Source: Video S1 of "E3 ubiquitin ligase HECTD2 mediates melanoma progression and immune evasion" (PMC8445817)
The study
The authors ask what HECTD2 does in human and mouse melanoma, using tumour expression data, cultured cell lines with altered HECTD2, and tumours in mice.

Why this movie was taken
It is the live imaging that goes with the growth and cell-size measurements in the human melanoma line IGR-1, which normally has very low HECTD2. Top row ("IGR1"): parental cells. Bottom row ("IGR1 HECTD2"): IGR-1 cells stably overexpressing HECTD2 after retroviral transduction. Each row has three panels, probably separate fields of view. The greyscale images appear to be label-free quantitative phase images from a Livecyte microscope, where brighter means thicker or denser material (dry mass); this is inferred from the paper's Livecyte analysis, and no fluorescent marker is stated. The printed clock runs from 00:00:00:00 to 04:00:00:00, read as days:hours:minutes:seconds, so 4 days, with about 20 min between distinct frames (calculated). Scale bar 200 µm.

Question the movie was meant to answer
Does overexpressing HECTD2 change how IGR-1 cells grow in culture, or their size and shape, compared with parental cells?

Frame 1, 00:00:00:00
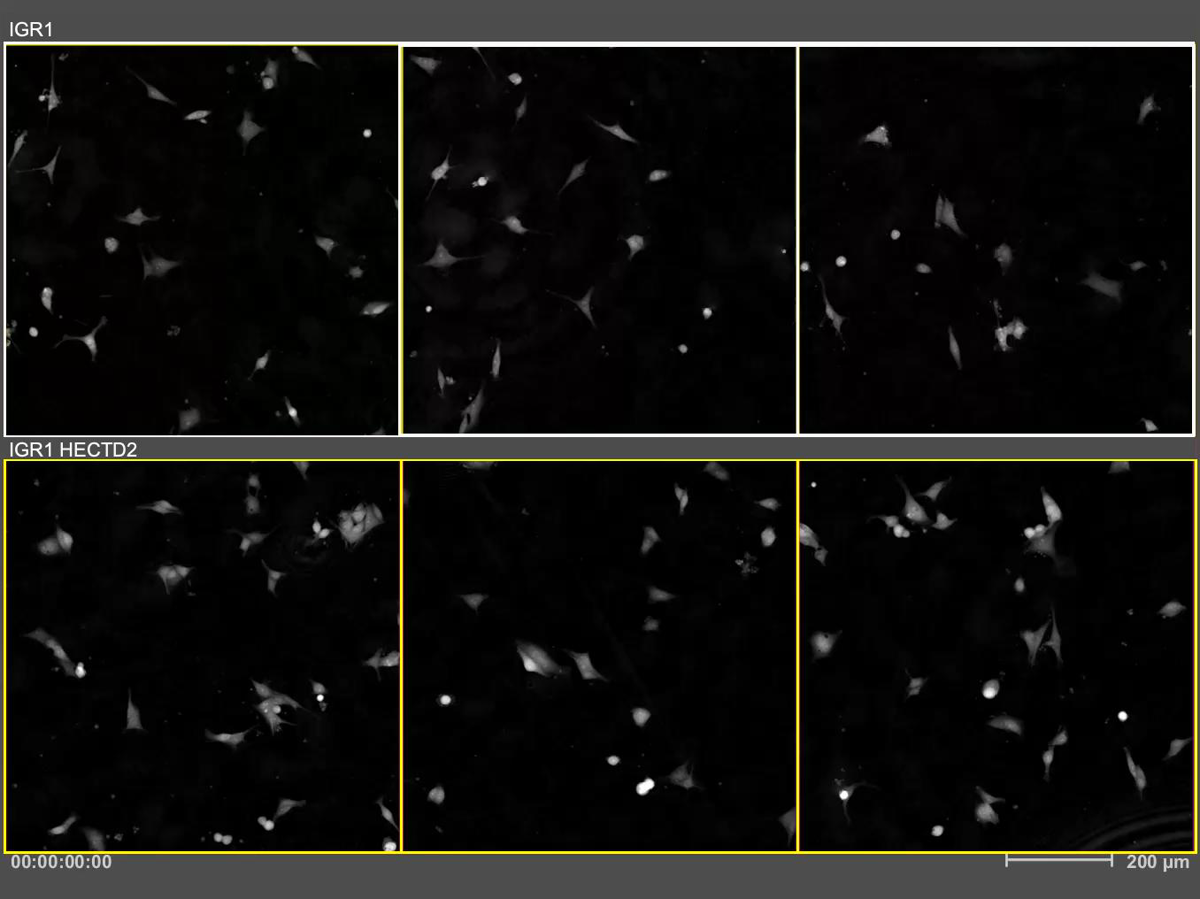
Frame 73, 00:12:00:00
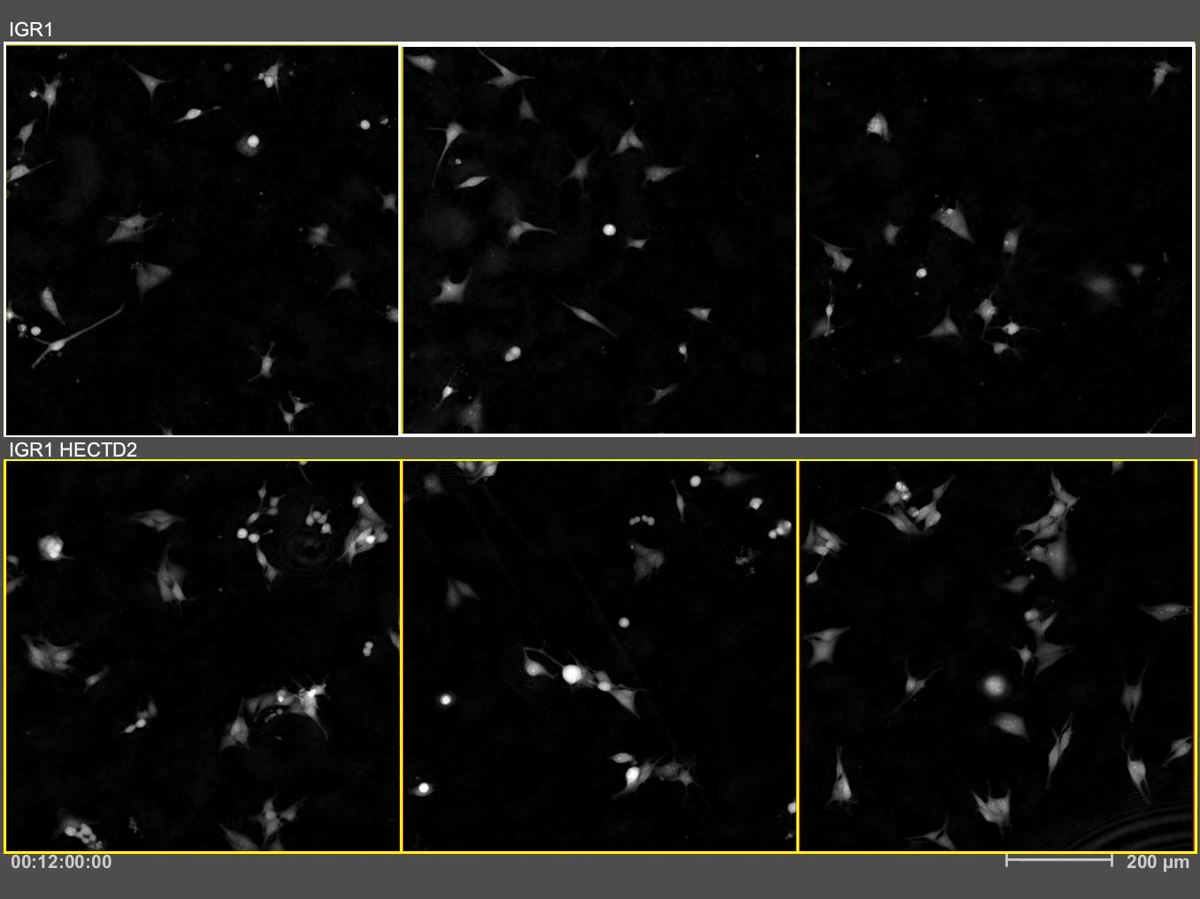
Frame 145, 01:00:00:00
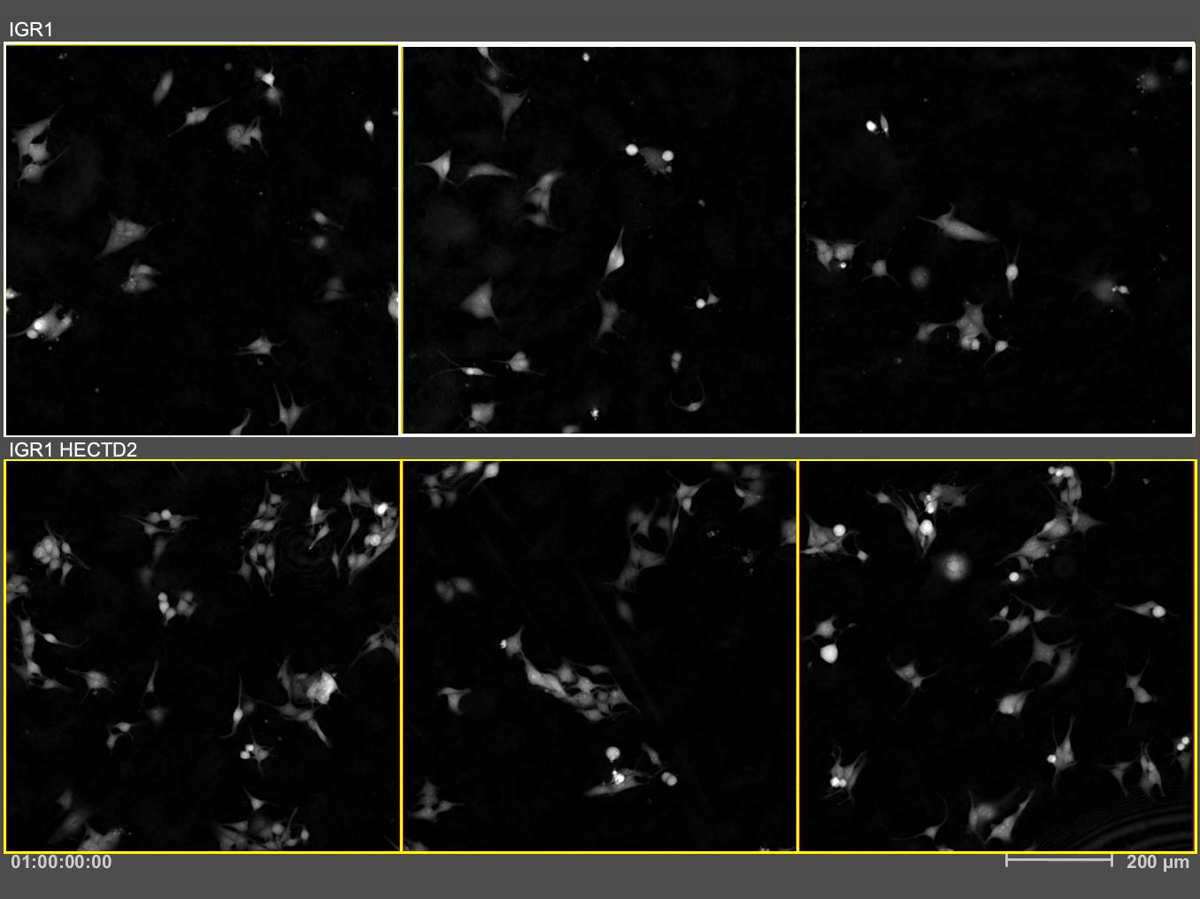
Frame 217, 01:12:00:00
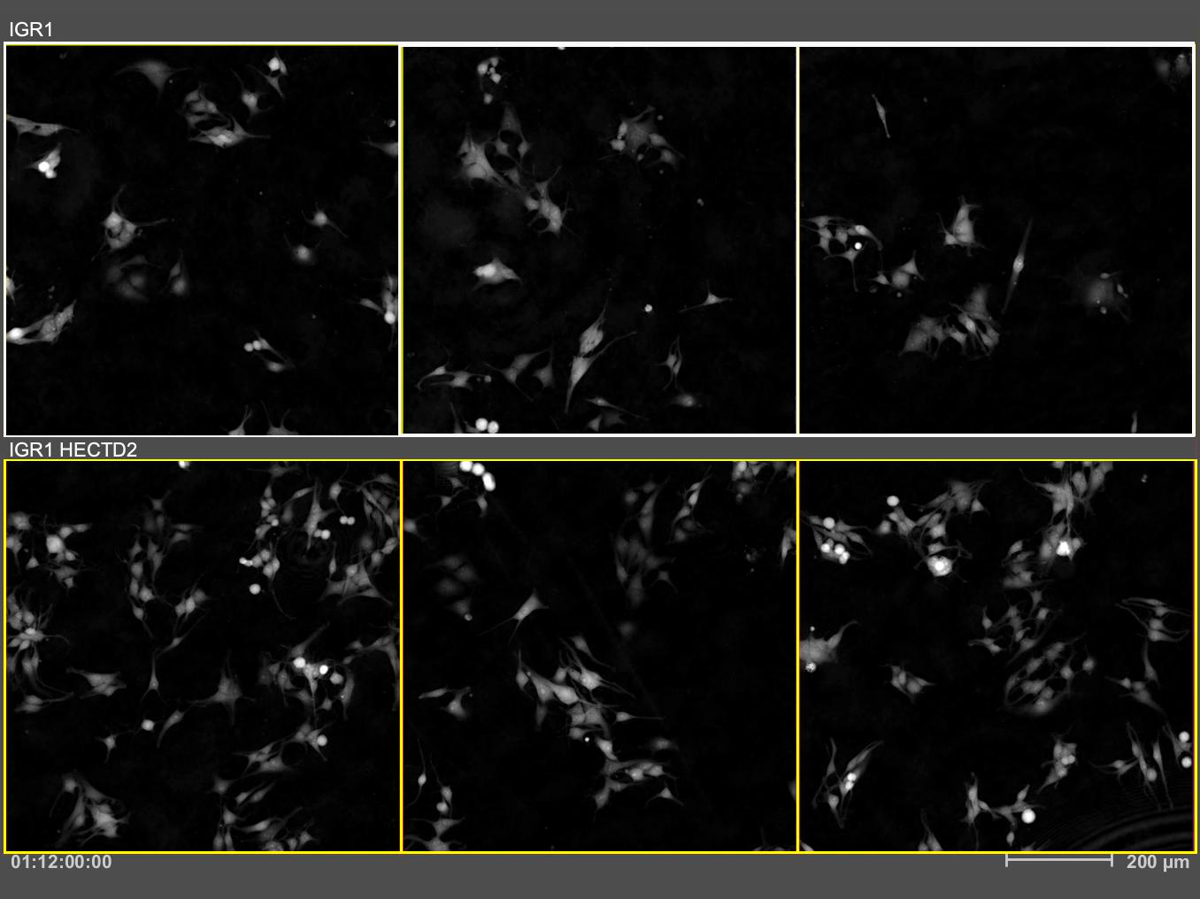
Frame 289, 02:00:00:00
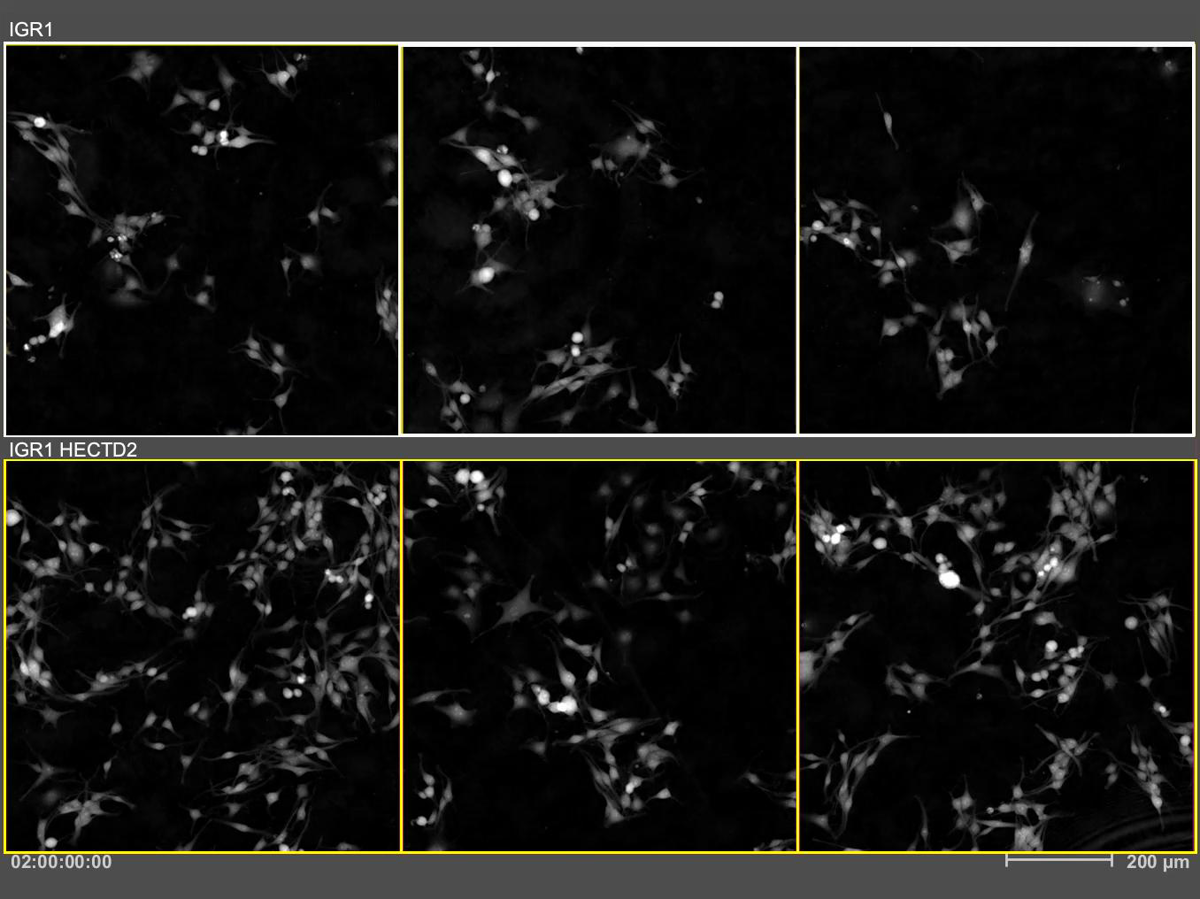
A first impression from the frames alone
Parental cells gain mass but hardly divide for about a day, while HECTD2 cells divide from the start. Seen: by 24 h parental numbers are up only about a fifth while their summed phase signal is up about half; HECTD2 numbers are up about 1.8-fold. Both lines then multiply steadily, and parental cells later grow at least as fast in proportion. A lag in division with continued growth is more specific than general slow proliferation. Inference: HECTD2 may shorten a recovery or checkpoint delay after plating, improve survival during it, or the lag may come from the lower seeding density and not from HECTD2.

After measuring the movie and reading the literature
Flat parental cell count hides real early divisions
In the first day of filming the control melanoma cells gain material while their count barely rises, as the paper's own growth curve shows, but at least 21 of them attempt division in the three filmed fields, so it is not a day without division.

The first reader saw parental IGR-1 cells putting on mass without multiplying for a day while HECTD2 cells multiplied from the start. As population curves this is right: parental peaks rise x1.00-1.36 over 24 h in 18 of 18 settings tried, HECTD2 x1.66-1.97, while parental phase signal rises x1.55. At 48-72 h the two counts grow equally fast.

It is not new. Fig. 2e of the source paper plots it from three experiments: a flat parental count to day 1, dry mass already rising, and HECTD2 rising at once. Both lines start near 150 cells there, and equal seeding 18 h earlier is stated, so the density imbalance in these fields is unlikely to be the whole cause.

The stronger claim, that parental cells hardly divide, fails. At least 21 clear division attempts occur in the three parental fields, five in the first 12 h and sixteen in the next, from about 64 starting peaks. Thirty-two clear HECTD2 events, from about 84, are a severe undercount, since the HECTD2 count itself rises by about 70. A short early parental lull is possible (5 of 18 early events, P=0.24) but not shown.

After anaphase, sisters often flatten into what looks like one cell and part hours later: 15 of 17 scorable parental divisions look like one body at 4 h, and three followed pairs part at 7, 10 and 11 h. With sixteen divisions at 12-24 h, unresolved sisters may hold down the 24 h count, which fits the rise and fall in signal per peak. That is inference.

It does not explain why the lines differ. HECTD2 sisters are also unresolved in 10 of 17 (P=0.12, weakening to 0.28 and 0.75 under other scoring), and automatic counts at division sites are no lower in parental cells (1.29 vs 1.16). More frequent HECTD2 division, or a different state at the start, is still needed. Cell loss was not fully counted, and 2 um pixels cannot tell touching sisters from failed cytokinesis.

The pattern does not repeat in the mouse movie, where parental count rises more than mass. There the wild-type, not the catalytic mutant, outgrows parental cells despite starting with fewer.

Verdict: a real, already plotted feature of the growth curve, misread as absence of division; HECTD2's role in it is undetermined. Decisive test: nuclear and membrane markers with full lineage tracking of both lines at matched local density, scoring first mitosis, abscission and death separately.

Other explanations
1) True post-plating lag or checkpoint delay, shortened by HECTD2. For: 5 vs 13 early clear divisions, equal later count rates. Against: 5 of 18 gives P=0.24, and 16 parental divisions follow at 12-24 h. A partial lull of about 12 h: 0.35; a day-long block: below 0.05.
2) Local density or clustering. For: these HECTD2 fields hold 1.3-1.8x more material. Against: 10,000 cells per well is stated; Fig. 2e starts both lines near 150 cells with the same lag; mouse HECTD2 starts lower and outgrows. About 0.15 as main cause.
3) Early divisions cancelled by death. For: blebbing and fragmenting divisions exist (P3 frame 145). Hourly-scale sheets show no mass die-off, but losses and exits were not counted. About 0.2 as main cause.
4) Cytokinesis failure with binucleation. For: P1 frame 82 shows no clear parting through frame 150, and multi-lobed divisions occur later. P1 frame 48 looks the same but lies against a neighbour, so is not clean. Against: several pairs part at 7-11 h; about 2 um pixels, no marker. About 0.15 that it is common.
5) Segmentation artefact alone. Against: difference between lines holds in 18 of 18 settings. About 0.05.
Causes overlap, so these do not sum to one.

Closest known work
PMC8445817 (source; opened): same cells; Fig. 2e plots the flat parental count with rising mass. Left as new: only that parental cells visibly divide during the flat phase and that sisters often part hours later.
PMC4110749 (opened passages): human embryonic stem cells; few normal cells divide after replating, and contact raises this. Same: a bottleneck after plating distinct from later cycle times. Differs: cell type, and death of daughters is a main cause.
PMC9343455 (opened passages): HECTD1 loss lowers cell number through longer mitosis. Differs: paralogue, loss of function.
PMC8923455 (opened, one passage): low-density growth effects in cancer lines. Differs: no HECTD2, no lineages.
PMC9737832 (opened with a word search): late-cytokinesis screen; no match for HECTD2.
PMC12217976 and PMC5438690 (not opened; listings): delayed or failed cytokinesis elsewhere.

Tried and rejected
HECTD2-dependent sister separation was tested three ways and not supported. The idea that joined sisters explain the difference between lines was dropped, since both lines show them. Later divisions (24-48 h) were scored before unblinding: parental 4 of 6 apart at 4 h, HECTD2 field 2 1 of 3; this hints that parental sisters part sooner later on, but about nine events, mostly chosen for clarity, prove nothing. The early strips were shuffled and unlabelled, but I had seen the same events labelled at small size, and one reader scored them. Two strips (P3 frame 86, H2 frame 96) have anaphase about 1 h after the nominal frame, so were scored at about 3 h. The first round-object tracker was rejected as a mitosis counter because of debris and bright cell centres; raw detector totals hold false positives. Parental growth at 72-96 h is not interpreted because the HECTD2 fields are crowded. A check gave no output and was repeated as a check.

